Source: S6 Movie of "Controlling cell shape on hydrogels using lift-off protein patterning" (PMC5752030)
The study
The authors compare two ways of putting extracellular matrix protein patterns on polyacrylamide gels, photoresist lift-off patterning (LOP) and microcontact printing (μCP, stamping), and film dog kidney epithelial cells (MDCK) confined on the patterns.

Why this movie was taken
It shows the border of one MDCK cell on a 25 kPa gel patterned by μCP, to set beside a matching LOP movie. The protein pattern is a square frame of about 45 µm (collagen I mixed with labelled gelatin). The cells carry LifeAct-GFP (actin label), but this greyscale view appears to be phase contrast, with no fluorescence colour. The image is not a normal field of view: the path along the cell edge was straightened into one long strip, with the cell edge at the bottom and the space up to 10 µm outside the protein pattern above it. Distorted regions at the pattern corners were cleared. Frames are 5 min apart, 0 to 85 min, clock at upper left. Scale bar 10 µm.

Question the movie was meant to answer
What does the cell's edge (its lamellipodia) do over time along and outside the border of a stamped protein pattern?

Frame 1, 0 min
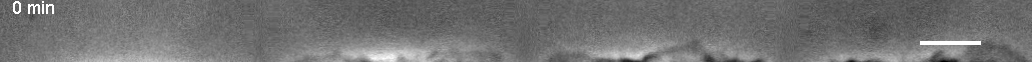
The MDCK cell is confined by adhesion: its integrins can grip the stamped collagen I and gelatin frame, while the bare polyacrylamide outside should offer almost nothing to hold. At such a border, Arp2/3-driven branched actin normally pushes thin lamellipodia outward. A protrusion that finds ligand can build adhesions and stay, whereas one that finds none is usually swept back by retrograde flow and myosin II contraction, and contractile actin bundles tend to hold the edge taut between adhesions. The edge therefore tests how sharply the stamped protein ends. The protein is not visible here, but in the companion full-field movie of this same cell the labelled gelatin ends raggedly, in small spikes that reach up to about 1.4 µm past the strip's base on the third side, so the lowest ruffles there may still stand on protein.

At the start, the cell is already probing past the border, but unevenly. Three of the four unrolled sides carry low, ragged, phase-dark ruffles, the tallest a peaked protrusion on the third side reaching roughly 3.5 µm out, with a similar one about 3 µm high at the far end of the fourth. The first side shows only a smooth glow, probably phase halo from the thicker cell body, so its edge seems to be held at or inside the border. Beyond these protrusions, most of the 10 µm margin is empty. One frame cannot tell whether they are advancing, stable or retracting.

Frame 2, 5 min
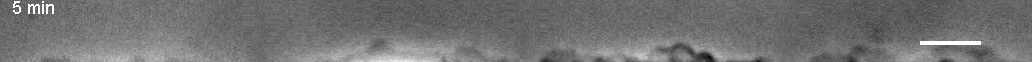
The cell is remodelling its edge within a single 5 min interval, so these protrusions look like short-lived probes rather than settled extensions. On the third side, the peaked protrusion has become a rounded, darker arch with a paler centre, reaching no farther out than before. Darker phase contrast suggests thicker material, so its thin front has probably failed to find firm adhesion and is lifting and folding back into a ruffle as actin flows rearward. A small membrane bleb could look similar, but in the full-field movie of this cell LifeAct-GFP is bright along this stretch, which favours an actin-rich ruffle. Fibroblasts on stamped squares likewise fold protrusions back over themselves where the surroundings are non-adhesive (PMC3237434).

Elsewhere the cell starts new probes: a protrusion now extends about 2–2.5 µm past the border on the fourth side, where there was only a compact dark spot, and a dark tip centred about 3 µm out and reaching nearly 4 µm appears on the second. Covering this in 5 min implies roughly 0.4–0.8 µm/min or more, plausible for actin-driven protrusion. The far-end protrusion on the fourth side is already lower. The first side shows only faint dark specks at the border, so it remains the quietest. Whether stray protein outside the stamp supports any probe depends on which ones persist.

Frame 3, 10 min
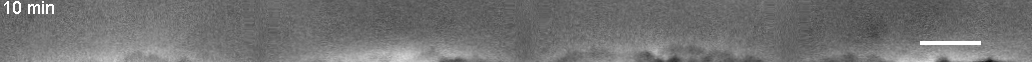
The cell withdraws most of its earlier probes and starts others elsewhere along the border, as expected if membrane past the stamp rarely finds enough ligand to hold. The second side's dark tip, about 3 µm out, is gone, leaving only a lower bump farther along. At the far end of the fourth side the protrusion has pulled back, leaving bright halo with dark spots at the border, probably compact folded edge. Losing 2–3 µm within 5 min means retraction at roughly 0.5 µm/min or more, consistent with actin retrograde flow and myosin II pulling back a poorly anchored lamella.

The third side behaves differently: its arch has broken up into a broad, ragged fringe about 2 µm high, so individual ruffles turn over while that stretch stays active. Sustained local Rac–Arp2/3 activity or stray protein could explain this. The first side now raises a low bump of about 1.5 µm, so its earlier quiet was temporary.

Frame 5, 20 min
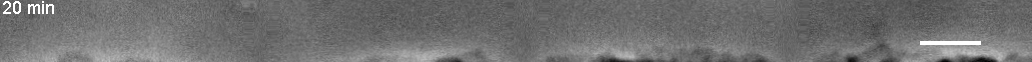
The cell keeps cycling its edge: probes form and collapse within one or two 5 min intervals, and none extends the spread area. The first side's bump was gone by 15 min, and by 20 min a new low one sits nearer that side's start, on the end next to the fourth side. On the second side a narrow spike reached nearly 3 µm at 15 min, then gave way to a lower, broader fold with dark material at its base, probably a failed protrusion compacted by rearward actin flow and myosin II.

On the fourth side, a dark nub at 15 min has grown into a peaked protrusion about 3 µm out, advancing at roughly 0.3–0.4 µm/min, while a neighbouring spike has sunk into a thick, dark border.

The third side held a fringe about 2 µm high at 15 min, but by 20 min part of its half toward the second side has sunk into a dark rim below 1 µm, and only the rest still reaches about 2 µm. Continued activity there favours a local bias, either polarised Rac signalling or stray ligand. Its failure to advance suggests that any ligand outside is confined close to the border.

Beneath this, the cell has begun to contract. The second side's phase halo fades to about 60% of its starting strength, and in the full-field movie of this cell the thick, LifeAct-rich body has shrunk by about a fifth since 0 min.

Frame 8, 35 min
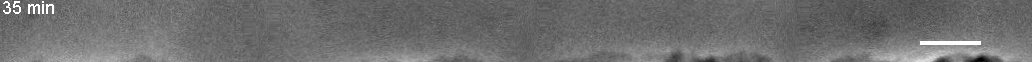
The cell pulls its thick body inward while its edge resumes probing without gaining ground. In the full-field movie of this cell the LifeAct-rich body has lost about a third of its starting area by 35 min and leaves a thin skirt on the stamp, so myosin II is probably rounding the whole cell up while the edge stays active.

The fourth side's 3 µm peak was gone by 25 min, a withdrawal of roughly 0.5 µm/min or more, so its extra reach did not give it lasting anchorage. The first side's bump also vanished, and after two quiet frames another low one, about 1 µm high, appeared farther along. The second side raised an arch about 2 µm high at 30 min that had largely flattened by 35 min.

The middle of the third side sank into a compact, dark rim by 25 min, below about 1 µm by 30 min, while the stretches beside it kept 1–1.5 µm; by 35 min a narrow probe near 2 µm stood there again. The dark rim is probably folded membrane and actin swept rearward. That probe rises where a spike of stamped gelatin reaches about 1.4 µm past the strip's base, so a little stray ligand close to the border may help restart probes without holding them out; a polarised Rac–Arp2/3 bias could add to this. Thick arches also re-form near the far end of the fourth side.

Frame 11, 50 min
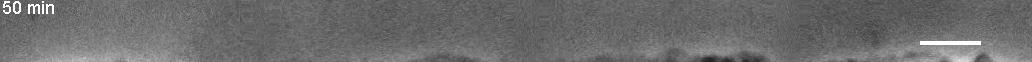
The cell repeats its build-and-collapse cycle on the third side, again without spreading past the stamp. The fringe widened into an arch over 2 µm high by 40 min and peaked near 3 µm at 45 min, with dark material gathering at its base. By 50 min the half nearer the fourth side had sunk into a dark rim about 1–1.5 µm high, leaving one bump near 2 µm over the same gelatin spike as before. A compact state appeared at 30 min too, so activity recurs here, though two collapses cannot establish a rhythm. Branched actin probably drives each build-up, and rearward flow with myosin II compacts membrane that lacks grip.

On the fourth side, the thick far-end arches subside to low bumps and a small peak about 1.5 µm high. The first side stays nearly quiet.

The second side qualifies my earlier claim that probes collapse within one or two intervals: a fold stays from 35 to 50 min where the 30 min arch stood, about 1–1.5 µm high. Weak anchorage close to the border, or repeated ruffling at one spot, could explain it.

The cell body keeps contracting. In the full-field movie its LifeAct-rich area is now less than half the starting value, and the second side's halo has fallen to under a third, so that side is probably being drawn inward beneath its lingering fold.

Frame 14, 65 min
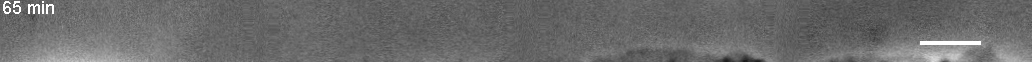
The cell now probes from its third and fourth sides while the second side falls silent, because its edge is withdrawing there. The second-side fold, lower by 55 min, was gone by 60, and in the full-field movie of this cell the LifeAct-GFP front on that side moves from just inside the border at 50 min to about 3 µm inside at 65 min, with the corner shared with the first side receding most. Any anchorage under that fold was temporary.

On the third side, the compacted edge rebuilt into a nearly continuous fringe by 60 min. By 65 min one half stands as a broad arch about 2 µm high, while the half nearer the fourth side has sunk back into a thick, dark rim. Protrusion and compaction therefore coexist along one side. This suggests that Arp2/3-driven assembly and rearward flow are set locally, on top of the whole-cell contraction that has already gathered the thick body into less than half its starting area.

The fourth side raised a low arch at 55 min that largely subsided by 60, then formed a peak of about 2–2.5 µm at its far end. The first side stays essentially quiet, and its LifeAct front lies about 1 µm inside the border.

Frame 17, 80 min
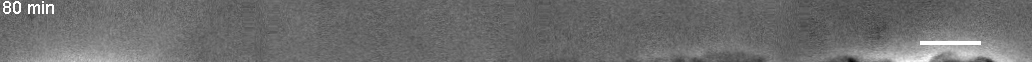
The cell swaps which part of the third side protrudes. The broad 2 µm arch on the half toward the second side collapsed by 70 min into a low, patchy fringe. The compacted half nearer the fourth side spread again by 70 min and raised a bump by 75, which broadened into an arch about 1.5 µm high by 80. Compaction therefore doesn't exhaust a stretch of edge: it probably re-nucleates Arp2/3 actin within minutes, even while the cell as a whole stays contracted.

At the fourth side's far end, the peak of about 2–2.5 µm folded into a thick, dark rim by 70 min, rose again in nearly the same place by 75, and was down to low lumps by 80, when a low arch stood several micrometres nearer the third side. Probing there can apparently turn over within about 10 min, so 5 min sampling may miss faster cycles. A favoured spot is likely, since activity keeps returning to it and the stamped gelatin forms a small spike there, reaching about 0.9 µm past the strip's base.

The first and second sides stay silent. In the full-field movie of this cell, which runs to 70 min, their LifeAct fronts then lie about 2 and 3 µm inside the border, so they have withdrawn from view rather than merely stopped ruffling. Whether weaker adhesion or lower Rac activity came first is not shown.

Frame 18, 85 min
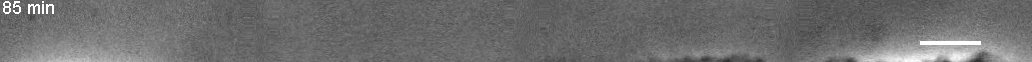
The cell ends the movie still probing past the border without keeping any ground, but now from two sides only. On the third side, the arch about 1.5 µm high near the fourth side has sunk within 5 min into a ragged, dark rim about 1 µm high. This is the same compacted state that followed earlier build-ups, probably membrane and actin drawn back by rearward flow and myosin II.

On the fourth side, the low arch flattens while a fold a few micrometres farther along rises to about 1.5–2 µm. This fold stands where the far-end peaks rose at 65 and 75 min, which supports a favoured spot there. The gelatin spike at that place could supply a foothold, although the correspondence alone does not prove it.

The first and second sides stay silent, as expected if their edges remain drawn inside the border. The fourth side's bright halo is now at its strongest, which fits a rounded, thick body lying near that side. Over 85 min, probes reached about 3–4 µm at most and none stayed out, so the stamped border capped the cell's spread but not its probing, and did not keep the cell spread to all four sides.

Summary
The MDCK cell grips the stamped collagen I and gelatin frame, while the bare gel outside should offer integrins little hold. Branched actin probably pushes thin lamellipodia over the border, and rearward flow with myosin II probably folds back those that fail to anchor; neither actin nor adhesions are visible in this strip. At 0 min the cell probes from three sides, reaching about 3.5 µm. By 10 min it has withdrawn most of those probes, and the first side briefly protrudes. The third side compacts in its middle by 25–30 min, rebuilds to about 3 µm at 45 min, partly collapses by 50 min, and at 65 min carries an arch beside a compacted stretch. The second side keeps a fold from 30 to 55 min, then is silent from 60 min. By 85 min only the third and fourth sides probe. The full-field companion movie shows this same cell to 70 min and explains the narrowing: its thick, LifeAct-rich body contracts to less than half its area, the whole actin footprint shrinks by about a fifth, and the edge withdraws most from the corner between the first and second sides.

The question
The cell's edge repeatedly protrudes past the stamped border and falls back, usually within 5–10 min, at roughly 0.3–0.8 µm/min. Probes reach about 3–4 µm (0, 5 and 45 min), and none stays out. Activity narrows from three or four sides (0 and 10 min) to two (from 60 min), as the cell contracts. The movie answers clearly that the edge is dynamic but confined, and only partly how it behaves: sampling every 5 min misses faster cycles, corners are cleared, and an edge inside the pattern is out of view. In the matching LOP movie, a nearly continuous fringe over 1 µm high runs along most of the border, against broken, patchy probes here. That fits a difference between the stamped and lift-off borders, but it is one cell each and this one is contracting. Two of the three single cells filmed on LOP gels also contract, so contraction is not peculiar to stamping.

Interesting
First, probing narrows to the third and fourth sides because the cell withdraws from the other two. By 70 min the LifeAct-GFP front lies about 3 µm inside the border on the second side and 2 µm inside on the first, yet still beyond the strip's base on the others. I am confident of the withdrawal, but not of its cause: weaker adhesion there, stronger contraction or photodamage are all possible. A paxillin marker with traction imaging, with and without blebbistatin, would separate them.

Second, the dark feet of the probes recur at fixed places on the third and fourth sides, and these coincide with small spikes of stamped gelatin reaching about 1 µm past the strip's base, more closely than chance alignment would give. The ragged edge left by stamping may offer footholds from which probes start but cannot advance. I hold this with moderate confidence, for one cell; overlaying gelatin and paxillin in more cells, or stamping patterns with designed spikes, would test it.

Third, compacted stretches of the third side protrude again within minutes, beside stretches doing the opposite, while the whole cell contracts. This suggests that assembly and rearward flow are set locally on top of a global contraction, with moderate confidence. Imaging every 5–10 s, with Arp2/3 inhibition (CK-666) or myosin II inhibition (blebbistatin), would test it.

